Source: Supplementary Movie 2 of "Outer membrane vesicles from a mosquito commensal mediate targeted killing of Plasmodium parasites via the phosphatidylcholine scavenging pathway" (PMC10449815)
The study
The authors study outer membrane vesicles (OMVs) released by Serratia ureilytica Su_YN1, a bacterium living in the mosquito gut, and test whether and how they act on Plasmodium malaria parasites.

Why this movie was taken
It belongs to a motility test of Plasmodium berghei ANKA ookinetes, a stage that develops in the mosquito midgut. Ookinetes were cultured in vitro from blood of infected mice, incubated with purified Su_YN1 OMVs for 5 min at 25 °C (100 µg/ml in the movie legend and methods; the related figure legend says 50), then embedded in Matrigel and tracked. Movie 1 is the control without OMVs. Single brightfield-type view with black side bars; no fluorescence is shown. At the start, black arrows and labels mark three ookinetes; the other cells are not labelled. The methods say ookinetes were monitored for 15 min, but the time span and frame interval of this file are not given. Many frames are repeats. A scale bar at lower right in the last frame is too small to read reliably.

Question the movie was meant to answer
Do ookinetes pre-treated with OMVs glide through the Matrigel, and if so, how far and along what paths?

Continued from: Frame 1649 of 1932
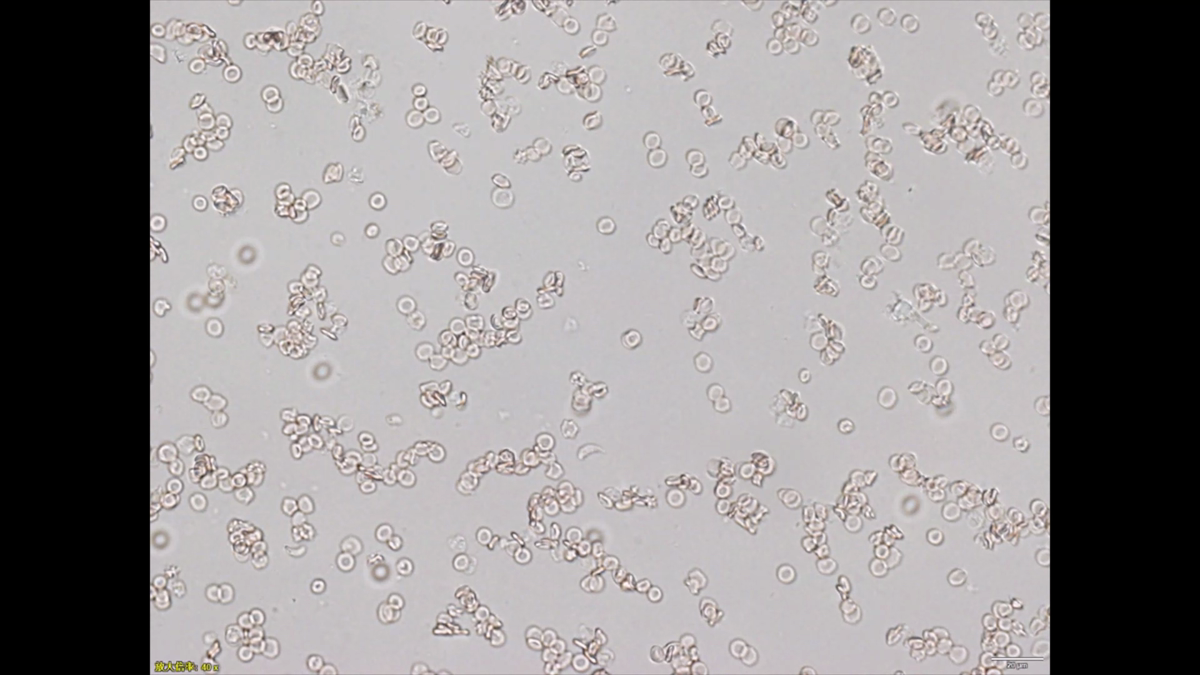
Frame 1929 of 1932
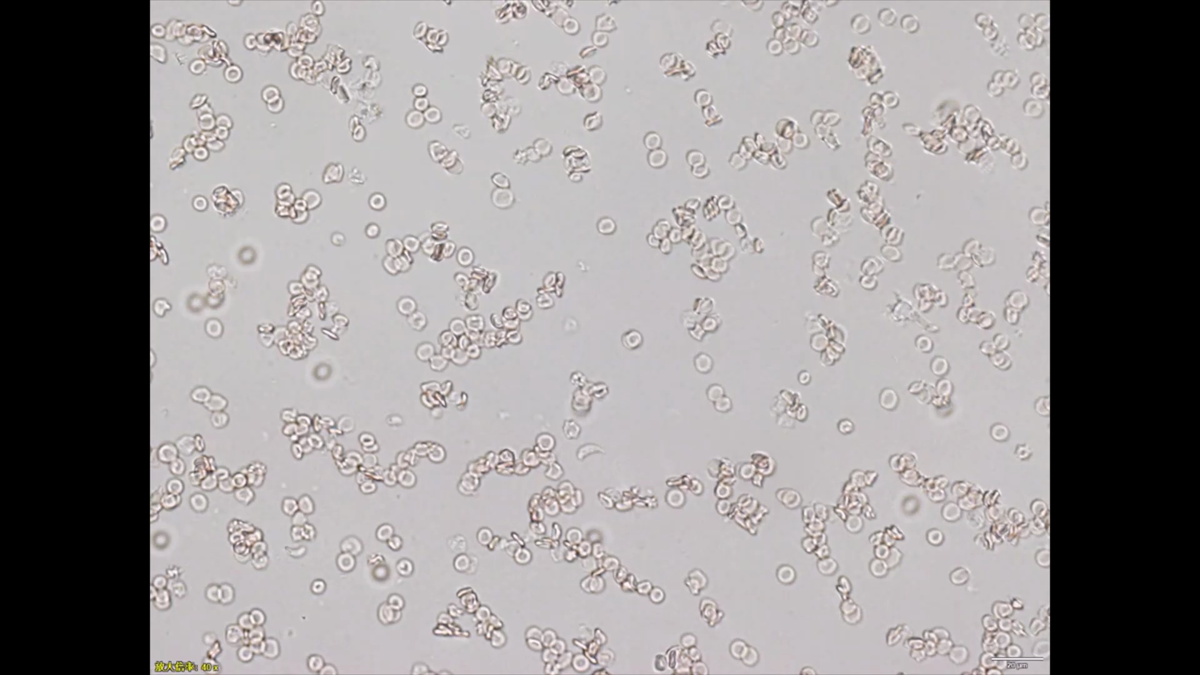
The marked ookinetes reach the end of the recording without detectable gliding. The central crescent turns by perhaps two degrees but does not advance. The second stays beneath its clump, whose lowest cells spread slightly; its own outline looks a little flatter in the last frame, but this is too small to separate from tilt or a focus change. The third still lies against its spiny body. Relative to fixed red cells, none of the three has moved as much as 1 µm since the start, less than a tenth of the central crescent's length.

Erythrocytes still shift passively: the travelling group closes its last gap and comes to rest against the larger cluster. A lone cell near the edge of the field moves about 3 µm and its outline becomes more notched, probably through tilting or crenation, an osmotic or metabolic shape change rather than parasite activity.

For these cells, the movie therefore answers the motility question: no measurable path through the gel. In the untreated movie, all four marked ookinetes turn, corkscrew and travel roughly 30–55 µm net over the same number of frames, so the contrast supports an effect of OMV exposure. It cannot separate disabled propulsion from death without gross lysis.

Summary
The ookinete glides when apical adhesins bind the matrix and an actin-myosin motor moves them rearward. No such propulsion is visible in the three marked parasites. From the first frame to frame 1929 the central crescent keeps its place and curvature and turns by only about six or seven degrees, mostly between frames 357 and 881. The second crescent stays beneath its red-cell clump, and the third, a thin process joined to a pale spiny body and probably the parasite, also stays put. Relative to fixed red cells, all three shift by less than 1 µm, against a central crescent length of about 11 µm.

Red cells do move. One group starts to turn before frame 73, leaves its neighbours, and travels about 21 µm, some three red-cell diameters: quickly at first, nearly stalling between about frames 420 and 750, then moving on slowly until it rests against a larger cluster near frame 1740. Other loose cells shift in a similar direction by a few to about 15 µm while most stay fixed, which favours weak flow or settling in a tilted gel. The real time, and so the speed, is unknown; the labelled opening, through about frame 29, is one held image.

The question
No gliding path is measurable in the OMV-treated ookinetes. Frames 65, 357, 1333 and 1929 show this best, because red cells travel between them while the parasites stay put, so neither repeated frames nor whole-field drift explains the stillness. In the untreated movie, at the same scale and with the same number of frames, all four marked ookinetes turn, corkscrew and end roughly 30–55 µm from where they began, among red cells that mostly stay in place. In other work, healthy *P. berghei* ookinetes in Matrigel make a net displacement of about 66 µm in 10 minutes [PMC4286792]. The answer is clear for two cells and probable for the third, and the control makes an OMV effect likely. The sample is small, the frame interval is not shown for either movie, and the treated field is more crowded with clumped red cells. The movie cannot tell whether OMVs stopped the motor, blocked adhesion or secretion, or killed the parasites.

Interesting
First, the crenated red cell beside the central ookinete turns by about 40 degrees and comes about 2 µm closer, while the crescent turns only a few degrees. The parasite may be gripped by gel or by residual adhesion, so a stopped motor need not mean lost attachment. I am moderately sure of the difference and unsure of the cause. Tracking inert beads and applying gentle flow would test it.

Second, a small particle settles on the third parasite and shifts along and across it between about frames 741 and 1401. Gliding parasites can carry surface-bound particles, so a motor that still runs without moving the cell could do this. I think passive drift likelier, because the particle moves broadly the same way as the loose red cells; beads bound to the surface of treated and untreated ookinetes would settle it.

Third, the third parasite seems joined to the spiny pale body, perhaps a leukocyte remnant or debris. Contact could restrain it independently of OMVs. My confidence is low; leukocyte and ookinete-surface (P28) staining, with viability dye, would show whether the two are attached and whether the parasite is alive.

